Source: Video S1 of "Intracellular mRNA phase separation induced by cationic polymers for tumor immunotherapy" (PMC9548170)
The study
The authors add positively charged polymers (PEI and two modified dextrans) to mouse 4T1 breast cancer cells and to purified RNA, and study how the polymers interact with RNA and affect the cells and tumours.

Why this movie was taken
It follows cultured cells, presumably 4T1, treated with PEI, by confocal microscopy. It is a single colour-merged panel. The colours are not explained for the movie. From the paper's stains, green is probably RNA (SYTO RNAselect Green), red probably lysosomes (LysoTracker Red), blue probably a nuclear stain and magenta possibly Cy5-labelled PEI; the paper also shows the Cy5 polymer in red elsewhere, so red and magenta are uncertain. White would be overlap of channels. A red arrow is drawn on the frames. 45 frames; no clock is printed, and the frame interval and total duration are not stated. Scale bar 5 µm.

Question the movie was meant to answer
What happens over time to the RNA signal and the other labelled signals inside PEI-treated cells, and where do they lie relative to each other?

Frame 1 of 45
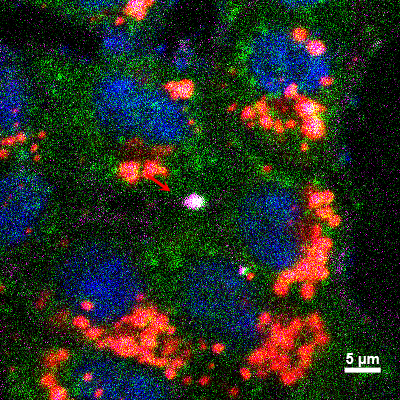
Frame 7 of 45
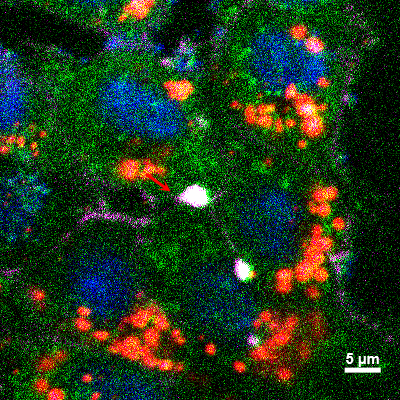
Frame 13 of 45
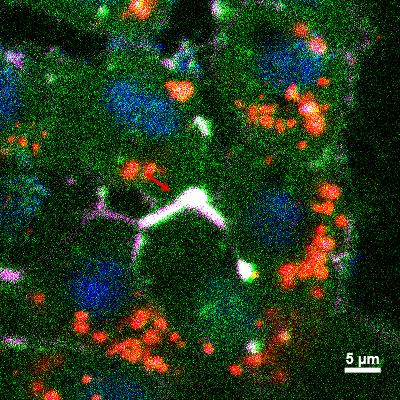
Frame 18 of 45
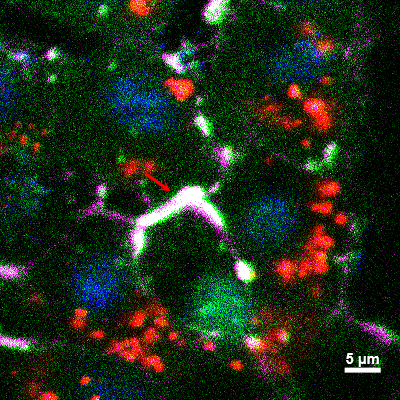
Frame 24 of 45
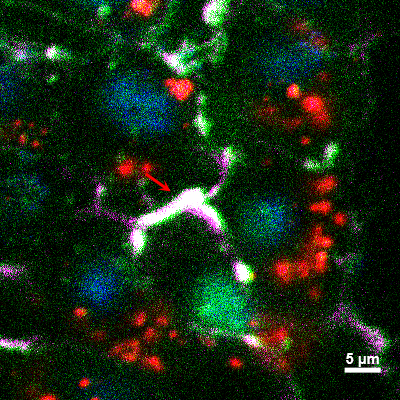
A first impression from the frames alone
One cell goes through an ordered collapse: its lysosome cluster disperses first, then cytoplasmic RNA stain drops, then the nucleus fills with RNA dye, then its cytoplasm restains. Seen: the lower-right lysosome cluster is already hazier than the others at frames 1-4 and thins to a few spots in diffuse LysoTracker haze by frames 11-12. The cytoplasm under the arms darkens around frames 9-12. RNA dye rises over the nucleus from frame 12 to about 21. The hazy region then fills with RNA dye from frame 27. A polymer line under the nucleus, continuing to the lower right, suggests that haze and nucleus belong to one cell. The notes treat these as separate events. Inference: lysosome loss may start before visible RNA depletion and mark the first cell to fail, in keeping with intracellular damage rather than only surface stripping. Focus drift may explain part of the lysosome change.

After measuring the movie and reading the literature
One PEI-treated cell fails early; order unresolved
In one of five polymer-treated cells the lysosomes fade, the cytoplasm loses RNA stain and the nucleus starts to take up dye within about two movie frames of each other, too close to say which comes first, and part of the lysosome change may be focus.

What would decide this cannot be done here: there is no membrane-breach dye, no z-stack and only five usable cells. A spot-width test for defocus failed its positive control.

The first reader saw one cell collapse in order: lysosomes, cytoplasmic RNA stain, nucleus, then restaining. The changes are visible, and in 1 of 5 nuclei compared this one fills earliest. The order is not established. With one set of regions the lysosome cluster and the cytoplasm reach half their fall at frames 11.2 and 11.3, and nuclear dye begins at 10.6-11.2. Across 81 region and window choices the lysosome-cytoplasm difference runs from two frames early to one and a half late, median near zero. A few right-edge lysosomes dim by frames 4-6, but early red loss is shared: 59%, 59%, 62% and 49% of the start in four clusters, with none in a fifth.

Neighbours give mixed evidence. Lysosome loss precedes cytoplasm loss clearly in 0 of 5 cells, although a global green step at frames 13-14 blurs four of those times. It precedes nuclear filling by threshold in 4 of 5, with the left cell depending on baseline, but two of those clusters largely recover, which points to focus. The fifth, right-hand cell fills its nucleus while its lysosomes stay granular, though they dim. In the cDex movie one cell fills its nucleus with lysosomes intact; in the DETA-Dex movie one cell shows lysosomes fading first, under focus shifts.

Focus remains a serious rival. The centre-left cluster halves and returns within a few frames. A left-edge cluster dims at the same frames as ours. The red haze stays in a lobe and does not fill the supposed shared cytosol. The lobe may be another cell, although late green joins it to this cell's rim. Its restaining follows the other nuclei, so it is not a private fourth stage.

My reading is one near-simultaneous failure in one cell, at about 50%. That it is a membrane breach, or caused by PEI, is inferred. The paper shows PI entry and a 15-min still that looks like this field, and no sequence was found in the parts read; supplementary pictures could not be shown. The nearest study opened, PMC6345847, timed lysosome and other death events under cationic particles in many single cells and found more than one order. What is left as new is one cell with an RNA stain. Interest is low.

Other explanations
1. Focus or cell-height change explains the lysosome part (about 30%). For: centre-left granularity falls to 13 at frame 21, then 24 by 23 and 33 by 32; lower-left falls to 16 at 26 and returns to 30. Diffuse red stays in the lobe (41-84 from frame 14, against 2-6 in cytoplasm under the arms and nucleus), unlike dye leaked into a shared cytosol. The left-edge cluster dims at the same frames. Against: right, lower-left and centre-left clusters are nearly steady at frames 10-12, and the lower-right does not return to its start.
2. Lysosomes fail first and cause the collapse (about 15%). For: right-edge lysosomes dim by frames 4-6; one region choice puts the cluster half-time 1-2 frames early; lysosome drop precedes nuclear rise by threshold in most cells; DETA-Dex bottom cell granularity 17 to 3 before its nuclear rise at frame 28. Against: other region choices reverse the order; the right-hand PEI cell and the cDex top cell fill their nuclei without comparable loss of granularity; two of the clusters recover.
3. The lobe is another cell or fragment (about 30%; can coexist). For: late green 179 in the lobe, 63 under the arms, and red confined to the lobe. Against: averaged late green shows the lobe continuous with the rim below the nucleus. Unresolved without z.
4. Bleaching, gain or display. Explains shared declines in frames 1-7 and global green steps at 13-14, 26-27 and 40-42, not the early nuclear rise.

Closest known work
Nearest, opened by keyword: PMC6345847. Same: cationic material, LysoTracker breakdown timed against other death events in single living cells, with lysosome-first in some cells and reversed order in others (lysosome against mitochondrial or oxidative events). Differs: amino-polystyrene particles in A549/Huh7, many cells, hours; no RNA stain. Left as new here: only one PEI-treated cell in which RNA-stain loss, LysoTracker fading and nuclear dye entry nearly coincide.
PMC9548170 (source, opened): PI entry, no sequence.
PMC10459729 (not opened): acridine orange method; says lysosome destabilisation often precedes death.
PMC6607116 (not opened): PEI derivative that favours endosome rupture; no order.
Other searches showed no direct match in titles and openings; open-access only.

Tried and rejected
- Whole-field drift, repeated frames: about 1 px, no repeats.
- Fixed order: not stable over 81 region and window choices.
- Ratio-normalised timing: unstable for lysosomes.
- Spot-width test of defocus: inconclusive, positive control failed, so no weight. Two of the six listed positions follow the same track.
- Free dye in cytosol: red confined to the lobe.
- Lobe restain as a private step: follows other nuclei.
- Red haze against late green lobe: r 0.59, overlap 0.60, not decisive.
- Other movies: cDex top cell, cytoplasm 100 to 47 and nucleus 68 to 157 by frame 8, granularity 23 to 28 (later falling to 20). cDex lower cell: no nuclear filling, so untestable. DETA-Dex bottom cell: lysosomes fade, recover, fade, then nucleus rises. DETA-Dex upper-right: nucleus rises while lysosome signal rises, after a focus jump.

